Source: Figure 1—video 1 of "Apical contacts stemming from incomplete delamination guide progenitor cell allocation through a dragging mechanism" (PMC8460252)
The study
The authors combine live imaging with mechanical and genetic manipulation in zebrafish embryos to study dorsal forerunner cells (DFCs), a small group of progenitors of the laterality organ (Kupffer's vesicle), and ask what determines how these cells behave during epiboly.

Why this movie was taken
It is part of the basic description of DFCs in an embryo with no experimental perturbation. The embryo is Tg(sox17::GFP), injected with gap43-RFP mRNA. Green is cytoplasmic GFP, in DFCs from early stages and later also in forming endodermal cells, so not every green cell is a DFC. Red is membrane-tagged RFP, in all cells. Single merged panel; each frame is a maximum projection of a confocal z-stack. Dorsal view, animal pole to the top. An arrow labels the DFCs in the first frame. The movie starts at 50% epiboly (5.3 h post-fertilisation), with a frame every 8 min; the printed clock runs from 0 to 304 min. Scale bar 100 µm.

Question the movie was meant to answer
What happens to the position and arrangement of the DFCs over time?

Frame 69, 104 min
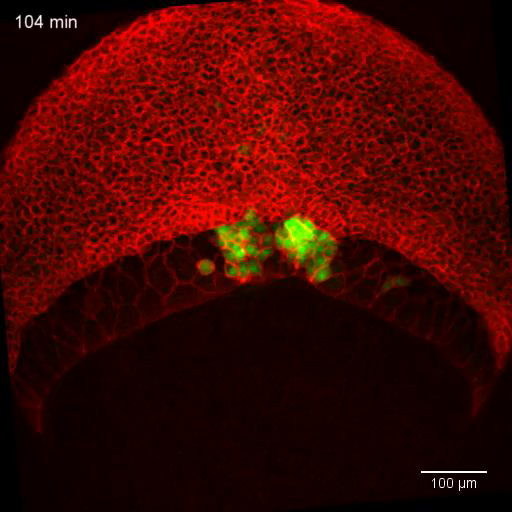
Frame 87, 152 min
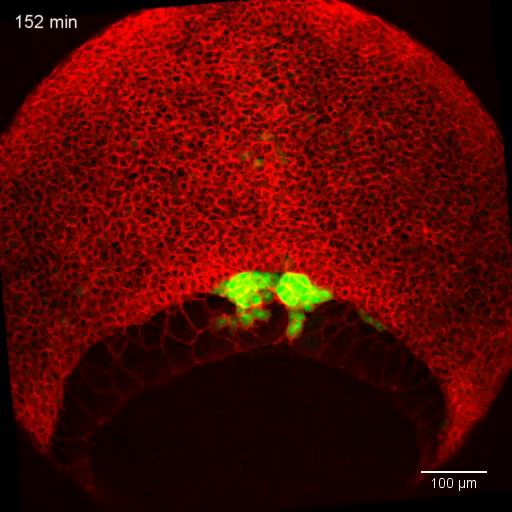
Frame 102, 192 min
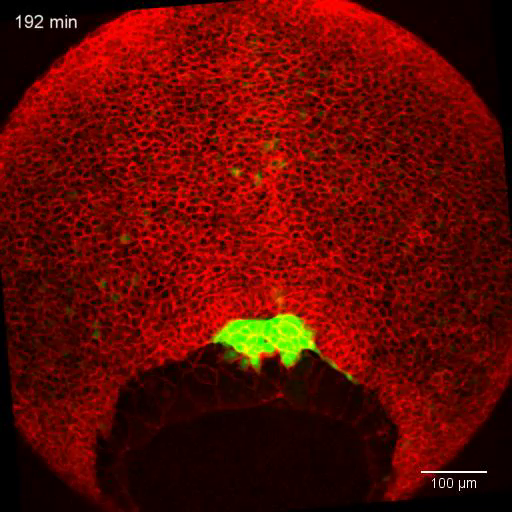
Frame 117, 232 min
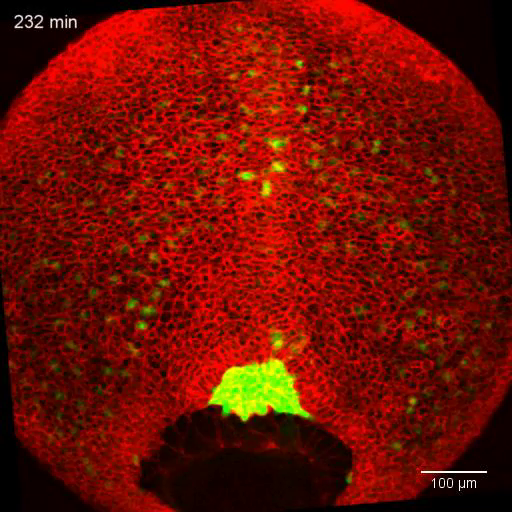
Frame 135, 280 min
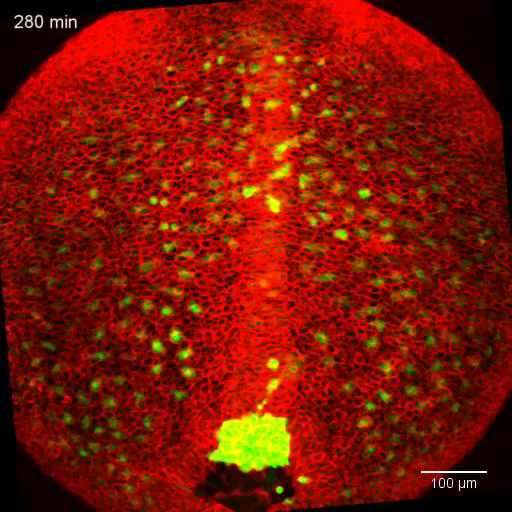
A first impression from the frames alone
Long-lived membrane focus left in the EVL after the DFC stalk retracts. Bright gap43-RFP foci sit at the vegetal tips of the DFC clusters while they are near the margin (about 80-104 min). After the stalk drops back, a bright focus remains in the EVL with cell borders radiating from it and travels with the strip. A similar spot is still visible near 216-232 min, roughly an hour after the stalk begins to fall behind, and a second spot may lie beside it. It could be an abandoned DFC apical remnant, a very constricted EVL cell, or a multicellular vertex formed when apical area is removed. Its persistence suggests detachment leaves a scar in the epithelium instead of simply ending a contact.

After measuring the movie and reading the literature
Departing cells may leave bits in the epithelium
In one zebrafish embryo a bright membrane spot stayed in the surface sheet after a string of organ-precursor cells fell back from it, possibly the pinched-off tip by which a cell had been hanging, and a second film shows such cells leaving bits of themselves behind.

The test this claim most needs, a DFC-specific membrane label on the focus, cannot be run here. RFP marks every cell and the focus carries no GFP. What follows is one focus in one embryo, supported by detachments in two others.

DFCs begin as epithelial cells, shrink their outer face to a point and hang from the EVL by it. What stays when they let go?

The observation holds. A compact gap43-RFP focus near the dorsal EVL margin is present in 11 consecutive images, 168-248 min, moving with the sheet. It is unsaturated and the brightest spot detected in the strip. At 168-176 min a red strand joins it to the right green stalk; by 184 min the strand is separate, and the green tip falls from about 18 to 50 µm behind. The second spot is real and merges with it at about 216 min. One object is therefore secure for 40 min; a bright site lasts 80.

Several measurements count against a DFC scar. A weaker node lay between the clusters before the stalk converged on it. Of two stalk tips examined, only one left a lasting focus. A lateral spot far from the cluster, not investigated, was nearly as bright at 208 min. A remodelled EVL vertex therefore stays a serious rival.

The best support is elsewhere. In Fig 8-video 2 F-actin is labelled only in DFCs, and 3 of 3 annotated detachments leave a punctum; a pair travels with the margin until it leaves the frame and is still in Fig 8J at 47 min. DFC-derived material is left behind in that embryo. In Fig 4-video 3, 1 of 1 detachment leaves an actin focus, but it falls towards ordinary vertex level roughly 15-25 min after the annotated detachment. Leaving something is thus seen in 4 of 4 annotated detachments in two embryos; lasting is not the rule.

The source paper shows these leftovers and one legend mentions them. I found no lifetime or fate in the passages read. The nearest independent case is apical abscission of newborn neurons. EVL cytokinetic bridges are too short-lived to fit easily.

Seen: focus, strand, separation, co-movement. Untested: membrane origin, a true cut, effect on the EVL. My view: a stranded DFC attachment about 55%, a remodelled vertex or constricted cell about 27%, a live tether about 10%. Mosaic DFC membrane label with ZO-1, followed to blastopore closure, would decide.

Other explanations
1. Constricted EVL cell or remodelled vertex without DFC membrane (about 0.27). For: the earlier node, converging borders, the merging neighbour, the lateral spot, and general brightening (a marginal vertex rises from 74 to 107). Marginal EVL cells intercalating into submarginal zones are reported in PMC8034978. Against: brightest at 168 min, when the strand to the stalk is visible and before late crowding.
2. Still-attached thin neck (about 0.1). For: faint vertical red line above the focus at 192 and 216 min. Against: green tip falls about 50 µm behind, beyond the roughly 0-18 µm attachment-body lengths of Fig 5I; the line could be an EVL border.
3. Cytokinetic bridge/midbody (about 0.03): wild-type EVL bridges last about 25-32 min and EVL division largely subsides. No division was seen, but at 8 min per frame one could be missed.
4. Debris or migrasome (about 0.03): does not explain the strand; untested.
5. Display artefact, saturation or repeated frames (about 0.02): excluded by checks.

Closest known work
Nearest: PMC8460252 itself (opened). Same: attachments, detachment, and a mark left behind (Figs 5E, 8J). Left as new: a membrane-labelled focus in one embryo, at one secure site for 40 min and as a merged site for 80 min, and the observation that persistence differs between sites.
PMC5653239 (opened; cites Das and Storey 2014): newborn neurons constrict, form a thin bridge and shed an 'abscised particle' of apical membrane. Same kind of event; differs in tissue (chick/mouse neuroepithelium) and in there being no spreading sheet.
PMC8034978 (opened): EVL cytokinetic bridges and marginal intercalation; a rival source of foci.
PMC7252506 (abstract only): abscission with cilium remodelling. Jiang et al. 2019 on migrasomes: cited in the source Discussion, not opened.

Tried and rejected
Saturation and frame duplication: rejected. High-gain views saturated and were replaced by measured scaling. Tracing back before 160 min leads to a weaker node between the clusters, not clearly to the green tip. Late brightening as growth: not needed, crowding and merging suffice. Actin decay in Fig 8-video 2: puncta at display maximum, not measurable. In Fig 4-video 3 the tracker may switch vertex from frame 96 on, so the fading time is approximate. Not run: follow-up of the lateral spot; neighbour counts; Fig 6-video 1, which is GFP only.

